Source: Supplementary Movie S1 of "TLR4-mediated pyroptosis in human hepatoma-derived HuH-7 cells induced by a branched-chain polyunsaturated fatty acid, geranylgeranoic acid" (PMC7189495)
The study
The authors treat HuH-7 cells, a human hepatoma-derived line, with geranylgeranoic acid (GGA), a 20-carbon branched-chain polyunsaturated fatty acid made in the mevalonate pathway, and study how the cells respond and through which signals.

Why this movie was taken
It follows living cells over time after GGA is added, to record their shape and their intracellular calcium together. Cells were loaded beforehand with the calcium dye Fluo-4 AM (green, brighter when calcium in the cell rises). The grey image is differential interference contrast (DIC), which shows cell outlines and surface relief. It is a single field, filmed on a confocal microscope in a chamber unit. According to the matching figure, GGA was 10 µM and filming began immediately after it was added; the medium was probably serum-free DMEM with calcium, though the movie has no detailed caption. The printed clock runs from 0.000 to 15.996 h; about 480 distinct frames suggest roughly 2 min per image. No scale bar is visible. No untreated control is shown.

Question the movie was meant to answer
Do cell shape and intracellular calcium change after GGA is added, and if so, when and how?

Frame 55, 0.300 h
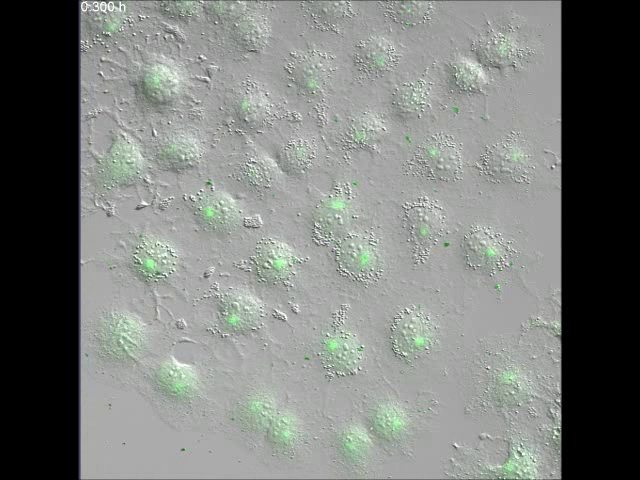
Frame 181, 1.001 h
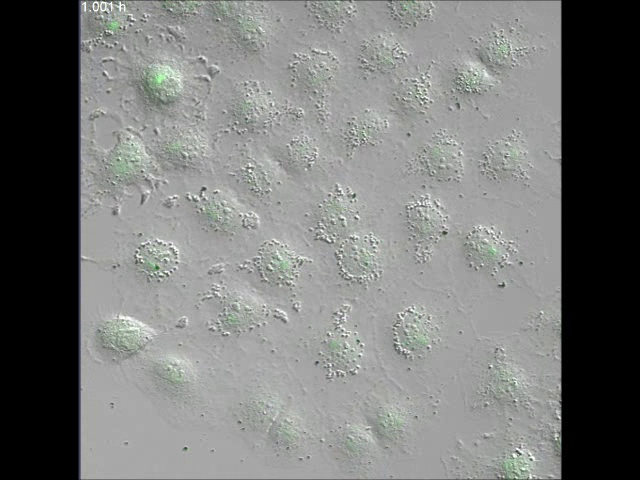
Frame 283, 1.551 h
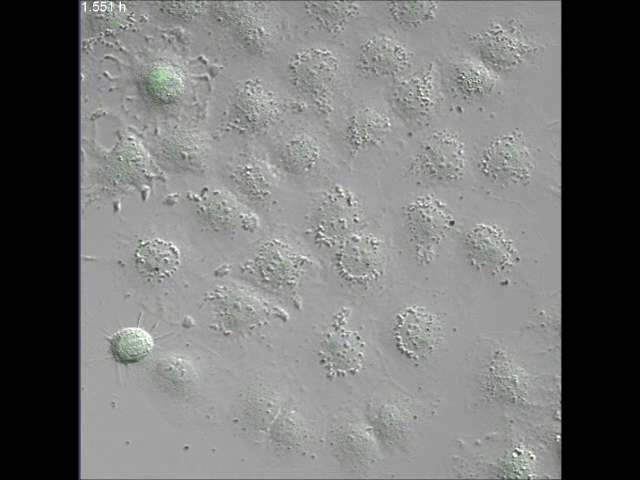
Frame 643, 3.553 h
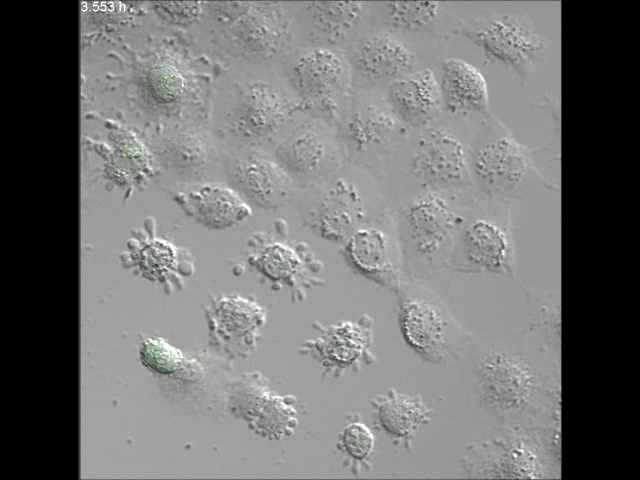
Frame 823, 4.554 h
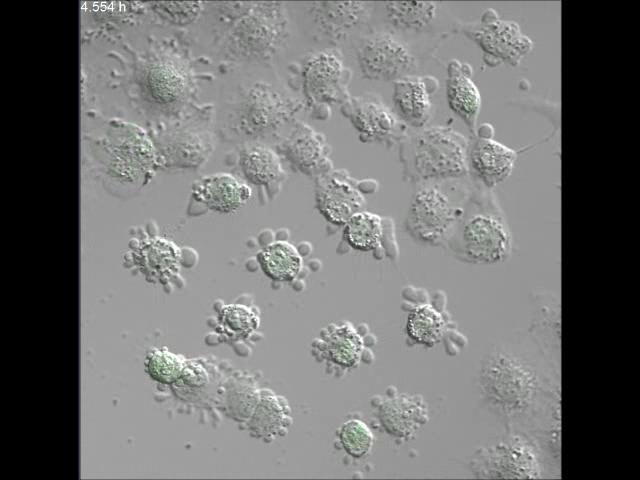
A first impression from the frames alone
Early juxtanuclear Fluo-4 signal roughly predicts which cells collapse first. Seen: at 0.300-0.434 h the strongest juxtanuclear Fluo-4 spots lie in a central-lower group of cells. Many of the same cells are the first to retract and bleb by 3.2-3.55 h, while dimmer upper interior cells stay flat until about 4-5 h or later. The match is partial: the bright bottom-right cell and the right-margin cell stay spread much longer. The notes treat the early signal as uninterpretable because of a refocus, but a refocus shared by the whole field does not easily explain a rank order among cells. Inference: early ER/Golgi calcium, GGA uptake, dye load or light sensitivity could set when a cell collapses. The dye-load version would warn that Fluo-4 or illumination contributes to death.

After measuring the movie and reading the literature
Early glow tracks position, not clearly cell fate
In one film of 38 liver-tumour cells, those glowing brightest soon after the fatty acid is added tend to shrink first, but most of this link goes with where cells lie in the dish, and the early glow appears during a refocus that also brightens specks outside the cells.

The tests that could settle this claim, namely vehicle with dye, GGA without dye, a calcium-insensitive dye and a second field, cannot be run: the paper supplies one movie. What follows is 38 cells in one field.

The claim is that HuH-7 cells with the strongest juxtanuclear Fluo-4 at about 0.3 h after GGA retract and bleb first. I timed retraction from shuffled grey DIC strips; the scores agree with dye-loss time (rho 0.87) and automatic motion (0.87). The raw trend is there: 9 of the 12 cells with brightest spots retract by 3.6 h, against 6 of the other 26; rho is -0.56 for the spot and -0.62 for whole-body green.

The juxtanuclear part does not survive. Body brightness does as well, spot-to-body ratio has the opposite sign, and spot excess carries nothing after position (+0.01). Among 64 neighbour pairs the brighter spot goes first in 58%.

Position carries most of the effect. Lower cells beside the cell-free area are brighter and earlier; height alone gives -0.64, and after linear position the body correlation is -0.21. Against this, body green keeps -0.46 after quadratic position (p 0.003, though p 0.14 with dye loss), and in the middle band both body (-0.76) and spot (-0.60) track T in 13 cells. Cells 37, 38 and 7 are bright and late.

The early signal is itself uncertain. The same ranking is present before the jump. The jump arrives as DIC sharpness doubles. Specks outside cells brighten too: 13 of 32 dark specks chosen without using green, many of the rest being relief shadows. The rise sweeps upward over 2-3 min with local refocus, although among the brightest 20 cells that link is weak (0.24). So a refocus shared by the field can produce a rank order. A true calcium rise is not excluded: at matched DIC sharpness cell green is 3.9-fold above frame 1, and specks could be dye-loaded fragments.

The paper reads the first peak as calcium in all cells and the second as variable, without relating them. Three plotted cells have similar first peaks, too few to decide. Supplementary figures hold no Fluo-4 data. Position-dependent responses (PMC10912784) and Fluo-4 side effects (PMC10659987) are known in other cells.

My reading, about 70%: two coinciding spatial gradients plus a refocus. Tilt, edge effects and dye load are untested causes. The useful by-product is caution about the 16-min peak.

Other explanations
1. Dye load or light damage hastens collapse (about 15%). For: body green beats the spot; ranking exists before the jump; quadratic-position partial -0.46 (p 0.003); middle band -0.76. Against: not significant for dye loss (p 0.14) and weak for automatic motion time (-0.19 after x,y); no effect in the top band; cells 37, 38, 7 are bright and late. Needed tests (no dye, less light) cannot be run here.
2. True early juxtanuclear (ER/Golgi) calcium sets collapse time (about 5%). For: raw spot rho -0.56; middle band -0.60; 3.9-fold rise at matched sharpness. Against: spot excess +0.01 after position, spot/body ratio of opposite sign, jump shared by specks. Needs a calcium-insensitive dye; not available.
3. GGA reaching lower cells first drives both (about 5%). For: rise sweeps upward, and late-collapsing 37 and 38 rise slightly late for their brightness (0.250, 0.256 h); half-rise vs T is 0.67. Against: after x,y 0.27 (p 0.11), among bright cells 0.19 (p 0.45); a lag of 2-3 min hardly explains hours.
4. Chance overlap of two smooth patches (about 5% as a separate cause). Smooth random fields of 100-150 px length give p 0.022-0.045 for body and 0.047-0.094 for spot; 60 px gives 0.002 and 0.009, which speaks against pure chance.

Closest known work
Nearest: PMC7189495 (opened), the source. Same cells and movie; reports both calcium peaks and variable timing. Left as new: only the descriptive, position-confounded link between early brightness and collapse order, and the caution that specks brighten with the 16-min peak.
PMC10912784 (opened): epithelial cells at colony edges respond more to interferon than interior cells; same principle of position driving variation, different stimulus and output. 
PMC10659987 (opened): Fluo-4 and related dyes impair cardiomyocyte function; makes dye load a plausible confound, not shown in hepatoma cells. 
PMC10320608 and PMC8626837 (opened, passages): GGA review and metabolomics; repeat the calcium timeline, no single-cell order. 
PMC10928192 (opened, keyword search only): heterogeneity in TNF-induced death; general context. 
PMC9399774 (abstract only): early calcium transients linked to neuron survival; a different relation.

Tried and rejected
Spot/body ratio as predictor: wrong sign. Rise timing instead of brightness: raw 0.67, 0.27 after position (p 0.11). Spot/frame-1 ratio: rejected because many frame-1 values sit at the display floor. Green half-decay time vs T: rho 0.59, not pursued because it mixes bleaching, leakage and calcium. Single-time DIC sharpness as cause of brightness: no correlation (-0.08). My first speck test selected on later brightness; replaced by DIC-based selection, which weakened 9 of 9 to 13 of 32 (many of the 32 are relief shadows). My earlier wording that debris cannot have a calcium response was too strong and is withdrawn. Dye-loss time of cell 29 is wrong because the cell left its fixed window; main call-17 tests were rerun without it. Limits: compressed RGB overlay, 8-bit display scaling, fixed windows, cells cut by the top edge, many correlations without multiple-test correction.

